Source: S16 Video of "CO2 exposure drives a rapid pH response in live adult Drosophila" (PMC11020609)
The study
The authors expose live, intact adult female Drosophila to CO2, the common fly anaesthetic, and monitor intracellular pH in the ovary with a genetically encoded sensor. They compare control flies with flies lacking all six Imaginal disc growth factors (Idgfs), which are chitinase-like proteins.

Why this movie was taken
It is one of 11 recordings of Idgf-null flies. The fly is glued ventral side down, slightly flattened, in a chamber and imaged by confocal microscopy through the abdominal cuticle. The ubiquitous, membrane-tethered sensor tpHusion has two fluorophores: superecliptic pHluorin (green, brighter at higher pH, dimmer at lower pH) and FusionRed (magenta, relatively insensitive to pH). Single merged panel. The yellow outline marks the measured region, in main-body follicle cells of an egg chamber. 100% CO2 is turned on at 1 min and off at 2 min. One frame every 15 s, printed clock 00:00 to 10:00 min:sec. Scale bar 50 µm.

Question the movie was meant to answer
Does the green signal, relative to magenta, change in the follicle cells during the recording, and if so when and by how much?

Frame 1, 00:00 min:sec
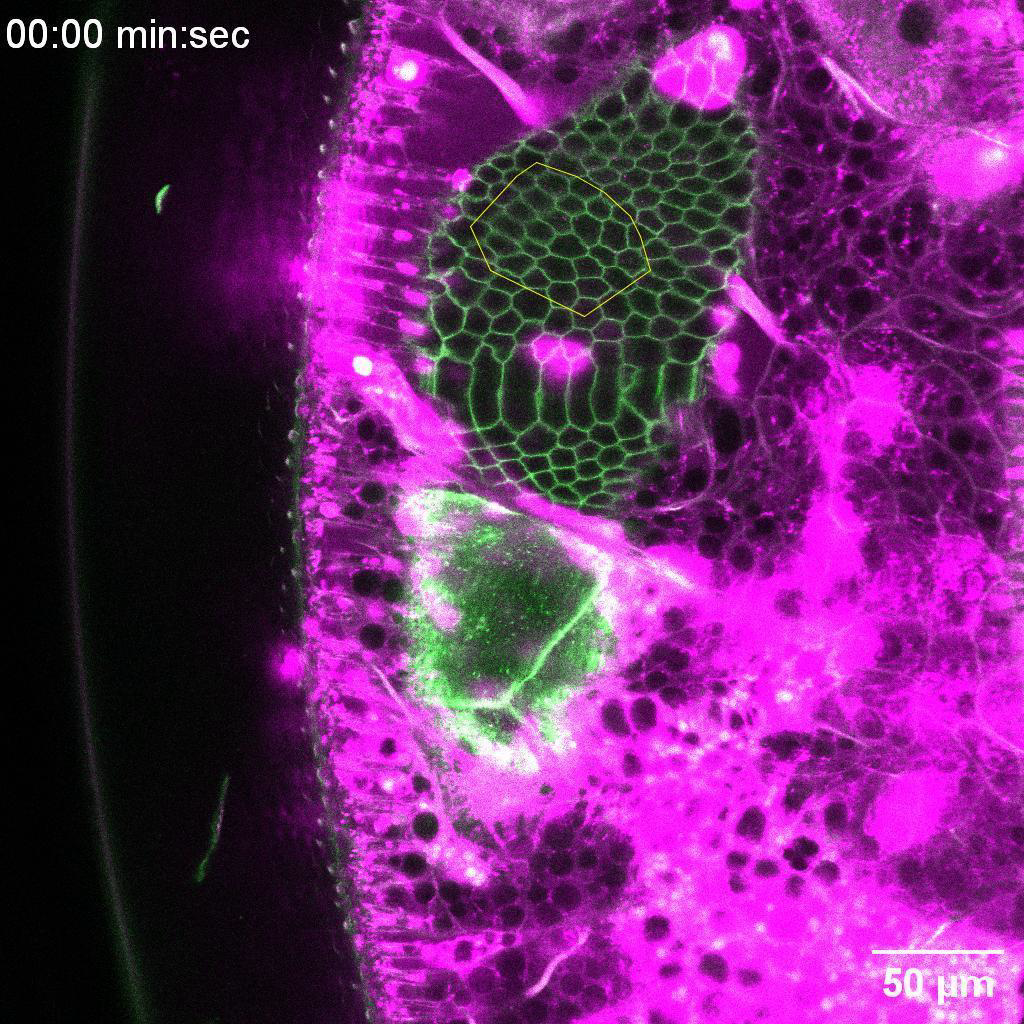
The follicle cells of an ovarian egg chamber are at their pre-CO2 baseline, with 100% CO2 due at 1 min. They form a secretory epithelium around the germline, which in late oogenesis builds the eggshell. Here they make a closed mosaic of polygons. A band of elongated cells crosses it where the chamber's edge also steps sideways, so movement during the line scan is a likelier cause than a regional cell fate, though one frame cannot decide. The large, bright-edged compartments next to the epithelium are probably germline, perhaps nurse cells of this chamber or a neighbouring one. Droplet-filled cells around the ovary look like fat body, and the thin branching lines are probably tracheae, which carry gas to the tissues.

In tissues generally, CO2 crosses membranes quickly and hydrates, aided by carbonic anhydrase, to bicarbonate and protons. Buffering, ion transport and CO2 washout then restore pH. The recording asks how far this happens without the six Idgfs, secreted chitinase-like proteins.

The sensor, held at the cytosolic side of the plasma membrane [PMC7021318], clearly lights the follicle cell borders, and pHluorin outshines FusionRed there, so cytosolic pH is high enough to keep it fluorescent. Without calibration this is a reference level, not an absolute pH. Strong signal in the FusionRed channel elsewhere may include autofluorescence, so it cannot be read as acidity.

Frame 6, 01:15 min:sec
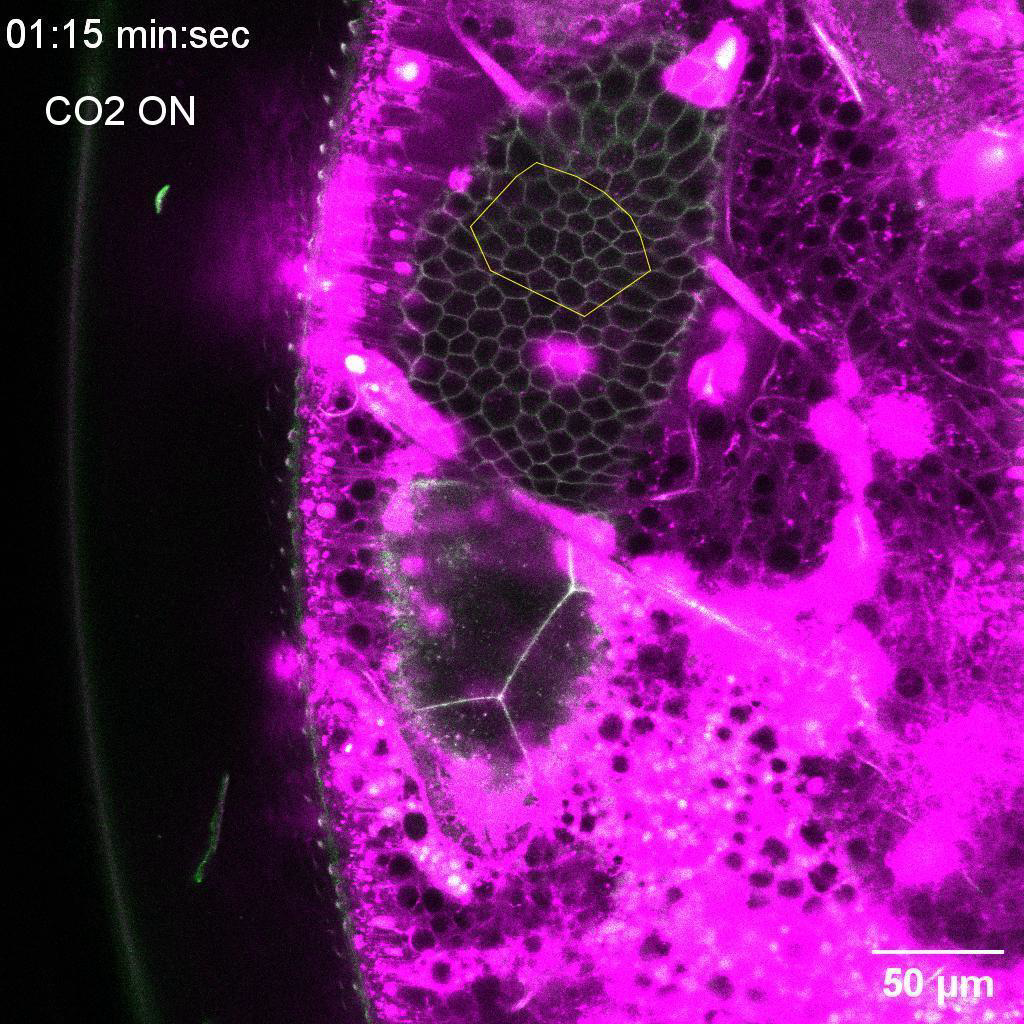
The follicle cells acidify within about 15 s of the CO2 label. Their border pHluorin is steady to 00:45, barely lower at 01:00, then falls by nearly half by 01:15, to just below FusionRed. FusionRed in the same cells hardly changes, the borders stay sharp and the fluorescent specks outside the fly stay bright, so defocus or weaker excitation is an unlikely cause. The probable nurse cells dim by about the same proportion, so the acid load reaches beyond the epithelium.

CO2 probably arrives through the tracheae, crosses the membranes and hydrates faster than buffering and acid extrusion can compensate; the protons then quench pHluorin. The six Idgfs are therefore not needed for this acidification to begin, though its size relative to controls cannot be judged from this fly alone.

Stretched and compressed bands of follicle cells change place from frame to frame before the gas, as expected if ovarian muscle moves the chamber while it is being scanned. The mosaic is more regular at 01:00 and 01:15, but the chamber still shifts clearly between those two frames, so contraction has not yet stopped.

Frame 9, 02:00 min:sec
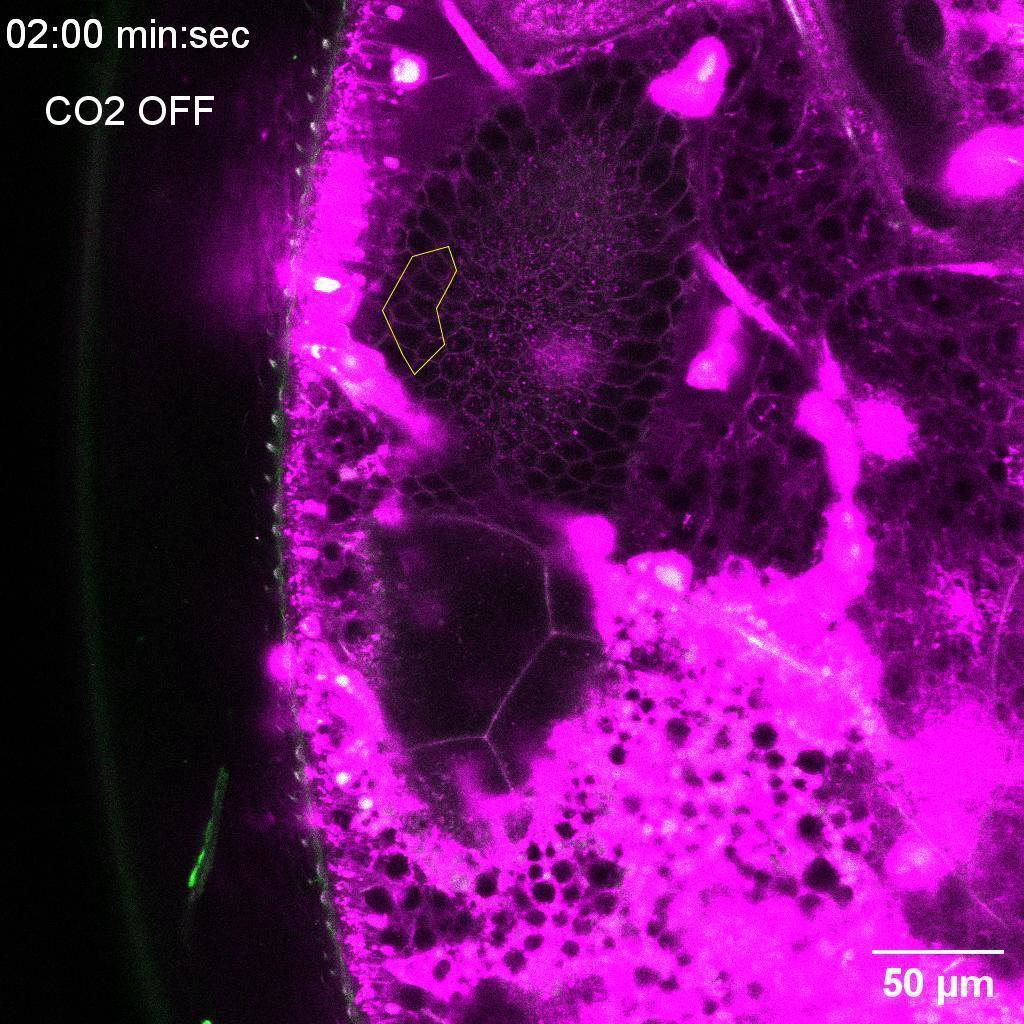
The follicle cells keep acidifying through the CO2 pulse, ever more slowly, and stand at their lowest pH as the gas goes off. Border pHluorin is down to about a third of its starting level by 01:30 and about a fifth by 02:00, while FusionRed hardly changes, so the fall is not a loss of focus. Proton production may be nearing balance with buffering and extrusion, but pHluorin is now so dim that it could hide a further fall.

The probable nurse cells acidify in step. Their membranes lose pHluorin in about the same proportion from frame to frame, and look brighter early on only because they started brighter. CO2 therefore seems to load these large cells as quickly as the small epithelial ones, within the 15 s between frames.

From 01:45 the epithelium's centre shows a fine, speckled mesh, probably the follicle cells' apical surface, and the measured outline is moved to the chamber's flank, where borders are clearer. The body-wall outline widens by 5–8 µm and debris outside the fly changes focus too, so the whole preparation has probably shifted relative to the focal plane. Muscles relaxing under anaesthesia could add to this.

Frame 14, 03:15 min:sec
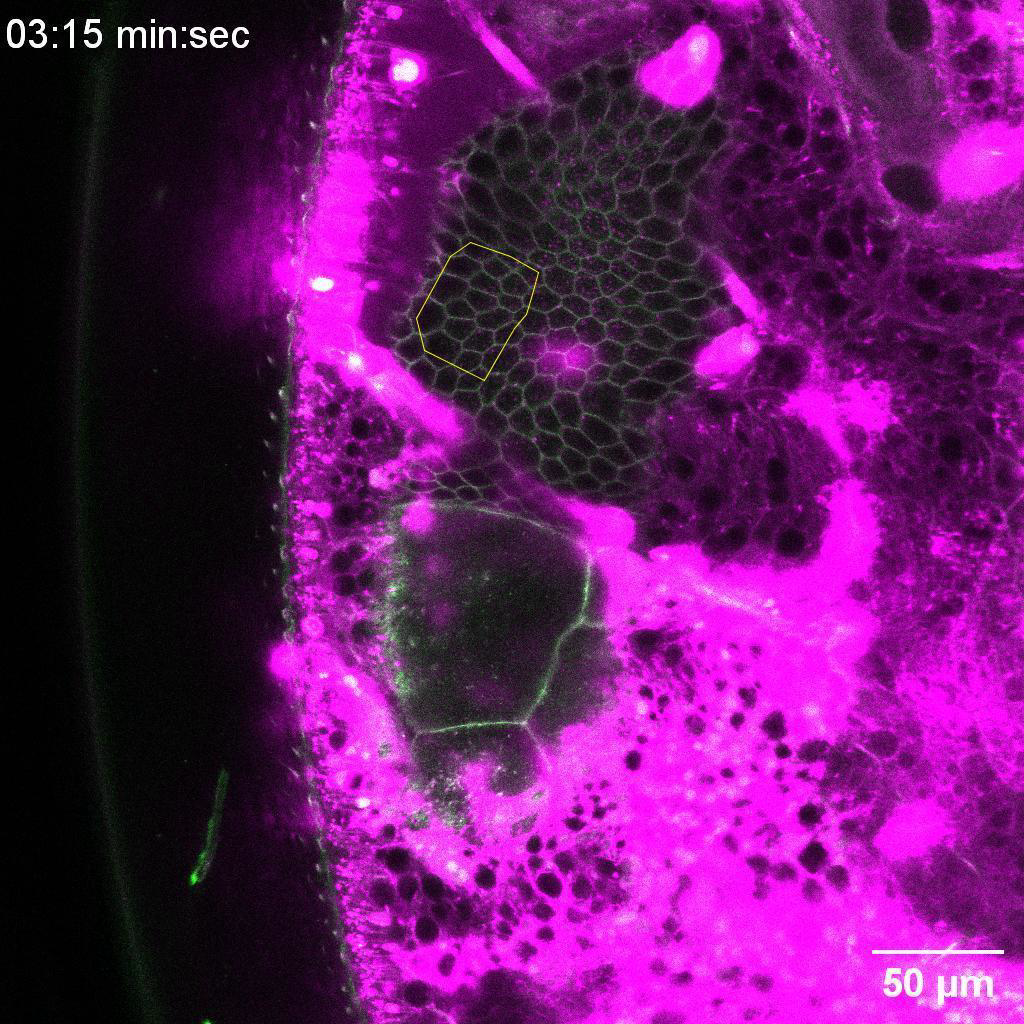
The follicle cells begin to recover from the acid load almost as soon as the gas goes off. Their borders still look dim at 02:15, but pHluorin is already slightly up from its 02:00 minimum, is clearer at 02:30 and rises steadily to about half its starting level by 03:15, when it nearly matches FusionRed. Recovery is therefore slower than the fall, but with no lag longer than about 15 s. CO2 must clear from the chamber and tracheae; its loss then pulls bicarbonate and protons back to CO2, with acid extrusion possibly helping. The six Idgfs are not needed for recovery to start.

The probable nurse cells recover in parallel, their membranes now slightly pHluorin-dominant. A sheet of small follicle cells, best seen at 02:45, runs from the main epithelium up to the nurse-cell membrane, so both probably belong to one egg chamber.

The speckled mesh gives way to sharp polygons as the follicle cells return to a mid-height plane. The chamber, almost still from 02:00 to 02:30, jolts by about 10 µm at 02:45, returns by 03:00 and changes shape by 03:15, so contractions are probably resuming. FusionRed stays level, so refocusing cannot explain the shift toward pHluorin.

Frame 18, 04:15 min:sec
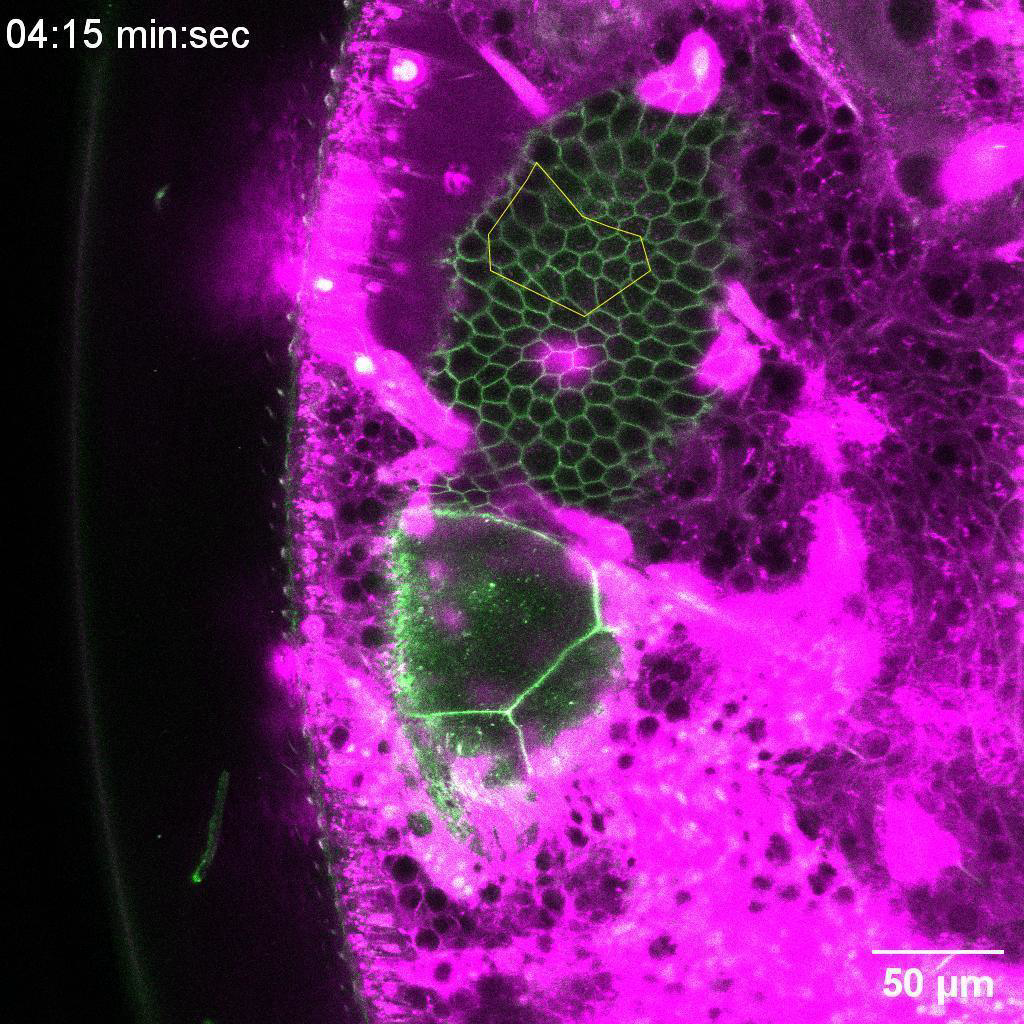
The follicle cells keep realkalinizing: two minutes after the gas went off, border pHluorin has regained nearly nine tenths of its pre-CO2 level. It overtakes FusionRed at about 03:30 and dominates by 04:15, but each step is smaller than the last, so the rise is slowing. FusionRed in the same cells stays level, so the gain is not brighter excitation or better focus. Debris outside the fly shows the focal plane drifting back: one speck lost under CO2 reappears while another fades. CO2 still leaving the cells probably consumes protons along with bicarbonate, helped by acid extrusion. If the cells pumped out acid during exposure, pH could overshoot baseline, as happens in other cells; later frames can test this.

The probable nurse cells rise in parallel, with intense membranes and more visible internal puncta, which supports a shared cause such as CO2 washout.

The egg chamber bends and shifts repeatedly, consistent with resumed muscle contractions, while the follicle cells remain a closed sheet. The changing cell outlines therefore probably reflect passive deformation.

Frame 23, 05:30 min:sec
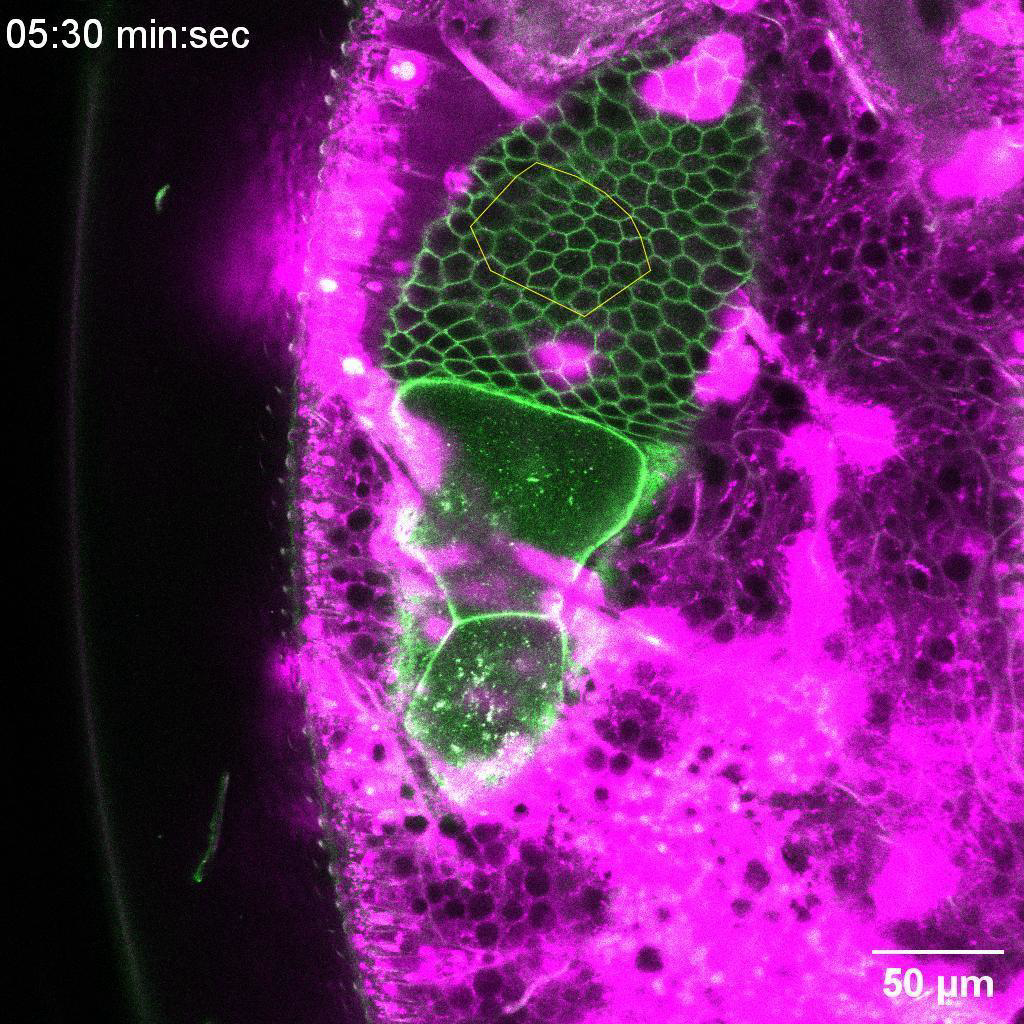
The follicle cells finish realkalinizing: border pHluorin reaches its pre-CO2 level by about 05:00 and gains little more. It rises much more slowly between 04:15 and 05:15 than from 02:45 to 03:15. This fits CO2 washout nearing completion, with acid extrusion perhaps finishing the job. FusionRed is now several percent below its starting level, so the ratio passes baseline sooner than pHluorin itself and exaggerates any overshoot. The brighter borders at 05:30 coincide with a large movement, so they are weak evidence for overshoot.

Ovarian muscle probably contracts strongly between 05:15 and 05:30, after weaker bending at 04:45–05:00; the ovary has contractile sheaths around each ovariole and around the whole organ [PMC1526757]. The front of the probable nurse cells moves about 45 µm toward the epithelium, and nearby follicle cells flatten into narrow rows. The stronger pHluorin signal and brighter puncta inside the nurse cells appear with this shift, so a new optical plane is likelier than a pH jump.

The direct contact strengthens the view that both belong to one chamber, perhaps around stage 10, with main-body follicle cells over the oocyte.

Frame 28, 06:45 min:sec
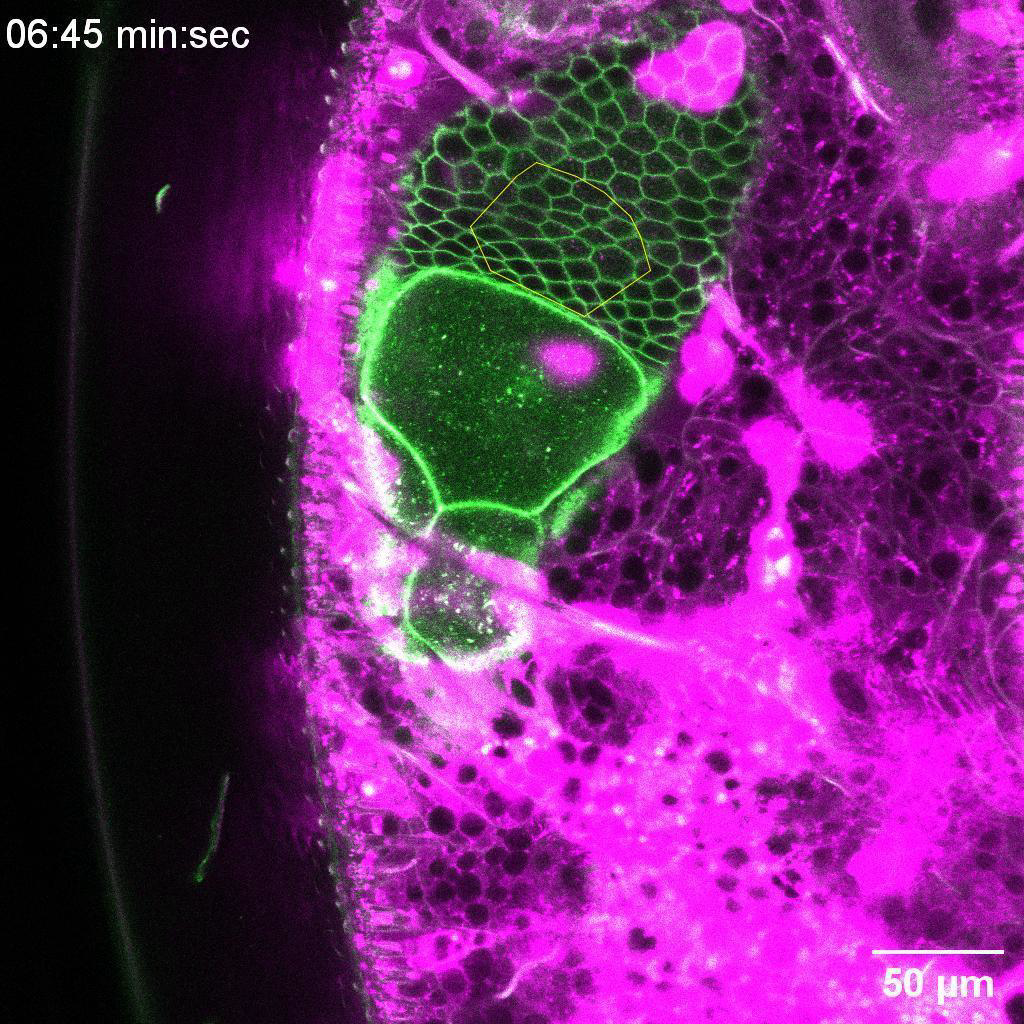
The follicle cells hold their recovered pH: border pHluorin clearly exceeds FusionRed from 05:30 to 06:45, with its highest readings while nurse cells press close. The ratio now sits above its pre-CO2 value, but about half of that excess is a FusionRed signal that has fallen by about a tenth, probably through bleaching. With pHluorin itself only slightly above its start, any overshoot is small and uncertain.

The ovary is now mechanically active. The probable nurse cells push toward the main-body epithelium at 05:45–06:00, fall back by 06:15 and push further at 06:45. Facing follicle cells flatten, then regain rounder outlines between pushes, so the sheet probably deforms and rebounds, although movement during the scan can also squeeze outlines. The body wall and two FusionRed-channel patches barely move while the chamber slides past them, pointing to ovarian muscle rather than abdominal wall. Streaked nurse-cell puncta at 06:00 probably record motion during the scan, since adjacent fat body smears too; cytoplasmic streaming is less likely.

At 06:45 the nurse-cell boundary reaches the outline's edge, so its bright membrane could bias the follicle measurement. Three-way membrane junctions there strengthen the nurse-cell identification.

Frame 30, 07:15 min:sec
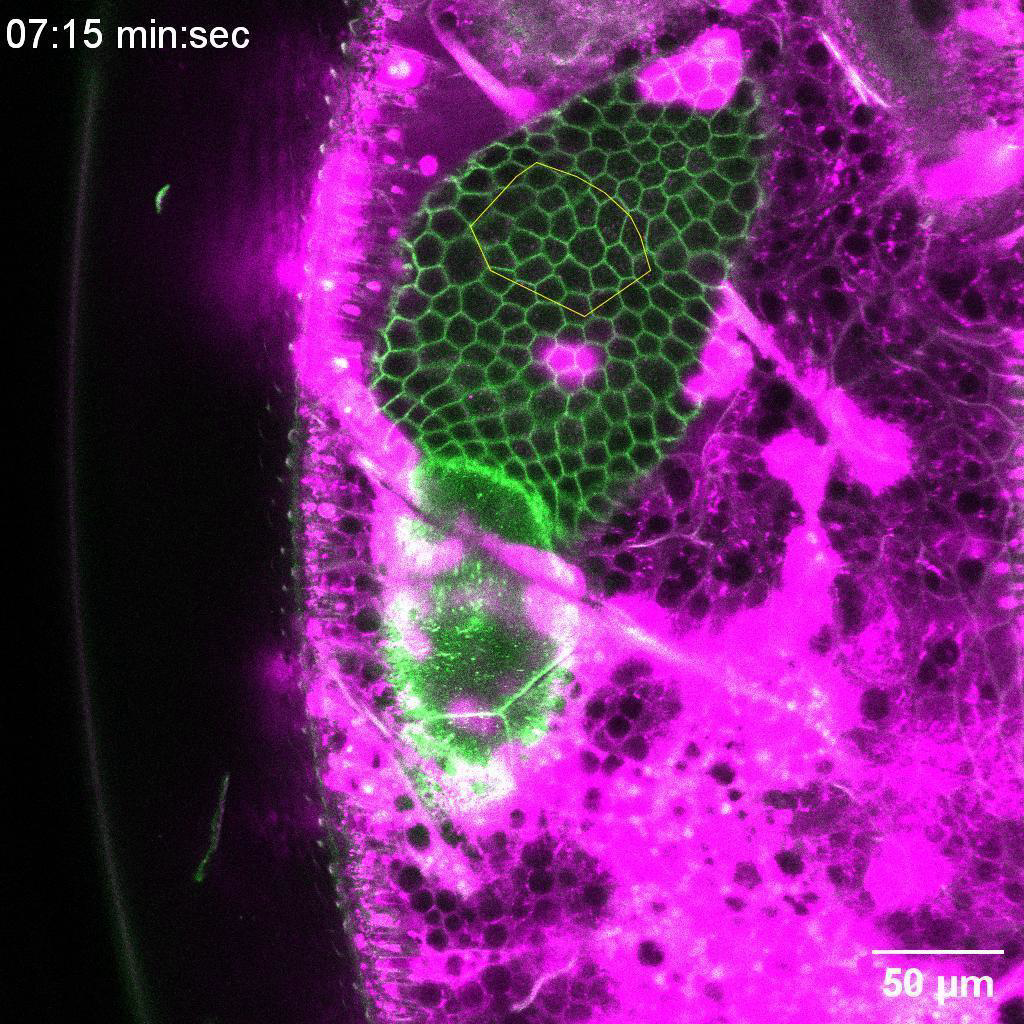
The follicle cells hold their recovered pH while the egg chamber rebounds from the strong push. Border pHluorin still clearly exceeds FusionRed at 07:15, with no sign of renewed acidification. The borders look slightly weaker than in the compressed rows at 06:45, probably because squeezing crowds and tilts the membranes, so this gives no evidence of a pH drop.

The release occurs in sequence. By 07:00 the far nurse cells, beyond the thin line crossing the chamber, already reach further from the epithelium, while the large nurse cell still presses on flattened follicle cells. By 07:15 the large nurse cell has mostly slid away, and follicle cells have moved into its place with rounded polygons. A contraction passing along the ovarian sheath could do this, though three frames cannot establish a wave.

The outline is trimmed at 07:00 to exclude the nurse-cell boundary, limiting the bias I raised. The FusionRed-channel patch stays put as germline, then epithelium, passes it, so it is not a nurse-cell nucleus.

